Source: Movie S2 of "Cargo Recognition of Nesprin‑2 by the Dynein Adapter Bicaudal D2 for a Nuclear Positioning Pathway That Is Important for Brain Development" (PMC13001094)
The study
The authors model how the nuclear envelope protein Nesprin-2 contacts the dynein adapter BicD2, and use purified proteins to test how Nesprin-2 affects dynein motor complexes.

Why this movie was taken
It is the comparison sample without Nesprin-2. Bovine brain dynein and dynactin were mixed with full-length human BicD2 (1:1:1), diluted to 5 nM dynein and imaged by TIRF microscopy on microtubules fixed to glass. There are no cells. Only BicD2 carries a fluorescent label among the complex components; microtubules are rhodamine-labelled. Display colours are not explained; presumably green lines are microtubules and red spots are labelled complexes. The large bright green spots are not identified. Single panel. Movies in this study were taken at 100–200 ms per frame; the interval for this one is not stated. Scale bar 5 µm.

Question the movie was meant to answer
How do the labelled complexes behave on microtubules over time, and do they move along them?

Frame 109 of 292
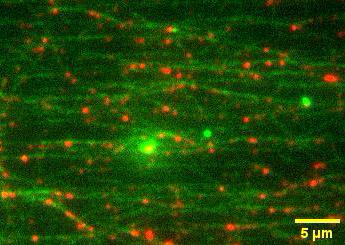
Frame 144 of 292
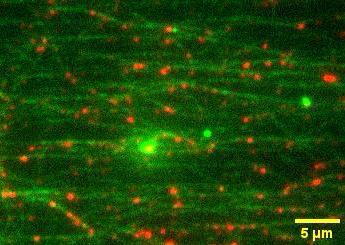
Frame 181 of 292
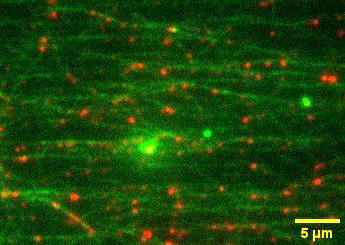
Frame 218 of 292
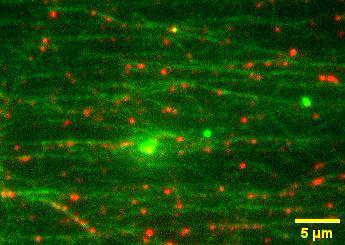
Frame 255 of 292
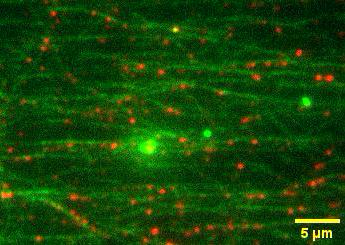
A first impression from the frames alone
Persistent directional switch: a complex goes out, retraces its path and continues past its starting point. Seen: the bright complex creeps about 1 µm obliquely rightward by about frame 100-144, reverses around frames 150-158, passes its dim neighbour and keeps going leftward to the end, about 2.5-3 µm from the turning point and well past its original position. The later part runs nearly horizontally rather than along the oblique line. Inference: two long one-way legs joined by one turn fit diffusion poorly. They fit a switch at a filament crossing onto a track of other polarity, or a handover between two motors in one spot. The change of path angle favours a track switch. The dim neighbour left behind fades.

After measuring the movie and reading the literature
A motor complex goes out, reverses, overshoots
One bright dynein–BicD2 spot crept about 1 µm along a bent microtubule track, turned round and went 3 µm back past its start in two quick bursts, one of 3 such two-way tracks among 168; why it turned is untested.

What made the complex turn cannot be tested here: filament polarity is unmarked, filaments are not resolved and no nucleotide control exists. What is seen is one bright BicD2-labelled spot that goes out and comes back. It creeps 1.07 µm rightward, mostly in frames 1-100, waits to about frame 140, then returns about 3.0 µm, ending about 2 µm beyond its start. The distances given by the reader hold. The timing does not: the outward leg is earlier, and the return is two bursts of about 1 µm (frames 142-156 and 188-208), a pause between them and slow creep after. Drift is at most 0.05 px.

The neighbour is not simply left to fade. A dim spot is left of the bright one until about frame 151 and right of it from about 153, then travels about 1.8 µm rightward. Passing and exchange of material cannot be told apart.

How special is it? Three of 168 tracks go more than 0.8 µm both ways; none of 72 to 227 do in the other movie, where few spots move. Bouts are common: 63 of 90 movers have persistent steps. For this spot p=0.002, which does not survive correction for 168 tracks, and its outward leg alone is unremarkable (p=0.094). My earlier shuffles used smoothed steps and overstated this. Simple diffusion is disfavoured, not excluded.

The reader favoured a switch at a filament crossing because the path changes angle. The microtubule signal bends with the path and shows no crossing. My leading inference, at 45%, is side-by-side filaments of opposite polarity, because a dim spot moves the other way on the same path. Against it, path-sharing movers agree in direction in 15 pairs and disagree in 1, and a brighter patch near the turn is within normal variation. Bidirectional bouts on one filament, or an obstacle such as the rigor kinesin on the glass, are nearly as likely (40%).

The main movie is the more mobile: 51-53% of tracks displaced, close to the paper's 53% for complexes with Nesprin-2 rather than 13% without. The definitions differ, but the movie labels may be swapped.

The paper reports DDB as mainly diffusive or static and describes no such reversal in the text and Figs 7 and 8. Reversals of dynein complexes at obstacles, plus ends and overlaps are published (PMC3985186; PMC3762337). This is one more example of a known behaviour.

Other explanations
Bidirectional bouts or diffusion mixed with bouts on one filament, or reversal at a rigor-kinesin obstacle: about 40%. For: paper calls DDB 'mainly diffusive or static' with frequent diffusion; reversal at rigor kinesin and plus ends is published; opposed traffic is rare here (1 of 16 pairs). Against: persistent steps; obstacles cannot be seen. Constant-mobility diffusion alone is disfavoured for this spot, not excluded.
Switch at a visible crossing (the reader's favoured version): about 7%. For: the path bends. Against: the green ridge bends with it and no crossing line is seen.
Brightness swap between two spots, nothing turning: under 5%. Against: the bright peak passes through intermediate positions in frames 144-151. Frames 152-153 are blended.
Drift or a sliding microtubule: under 3%. Against: drift <=0.05 px; the two spots separate in opposite directions.

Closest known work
Nearest opened: PMC3985186 (passages): dynein-dynactin RNPs move bidirectionally and reverse at rigor kinesin, tau and plus ends. Same: reversal, no kinesin needed. Differs: embryo extract RNPs, MSD slope about 1; this spot 1.62.
PMC3762337 (passages): yeast dynein is unidirectional on single microtubules, switches direction with long pauses in overlaps. Differs: yeast, no BicD2, overlaps identified.
PMC4158905 (passages): mammalian dynein alone static or diffusive; cites Ross 2006 on bidirectional dynein-dynactin, not opened.
PMC5574551 (passages): dynein, dynactin and full-length BICD2: stationary, diffusive, unidirectional.
PMC8956292 (passages): sister study, DDB gives few processive events.
PMC6056235 (passages): no matching reversal found.
PMC10662051 (abstract only): reversals with added kinesin-3.
Left as new: one example with full-length BicD2 and its two-burst, overshooting return; not a new kind.

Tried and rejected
Went against my reading: opposed traffic in only 1 of 16 path-sharing pairs; outward leg p=0.094; p=0.002 fails correction for 168 tracks; green patch within control variation, so overlap evidence was dropped. Smoothed-step shuffles replaced by unsmoothed ones. Drift and duplicates: none. Two-spot brightness swap: rejected. Pass versus merge-and-shed: ambiguous. Green-red correlation 0.71 at one site may be shared fading or bleed-through. Kymograph matching to Fig. 7A by eye: no match. 'Cluster of motors' rests on brightness only: this spot ranks 0.95 among tracks, the other two >0.8 µm two-way tracks 0.96 and 0.85, but two-way tracks >0.5 µm include dim ones (ranks 0.10, 0.39, 0.39).

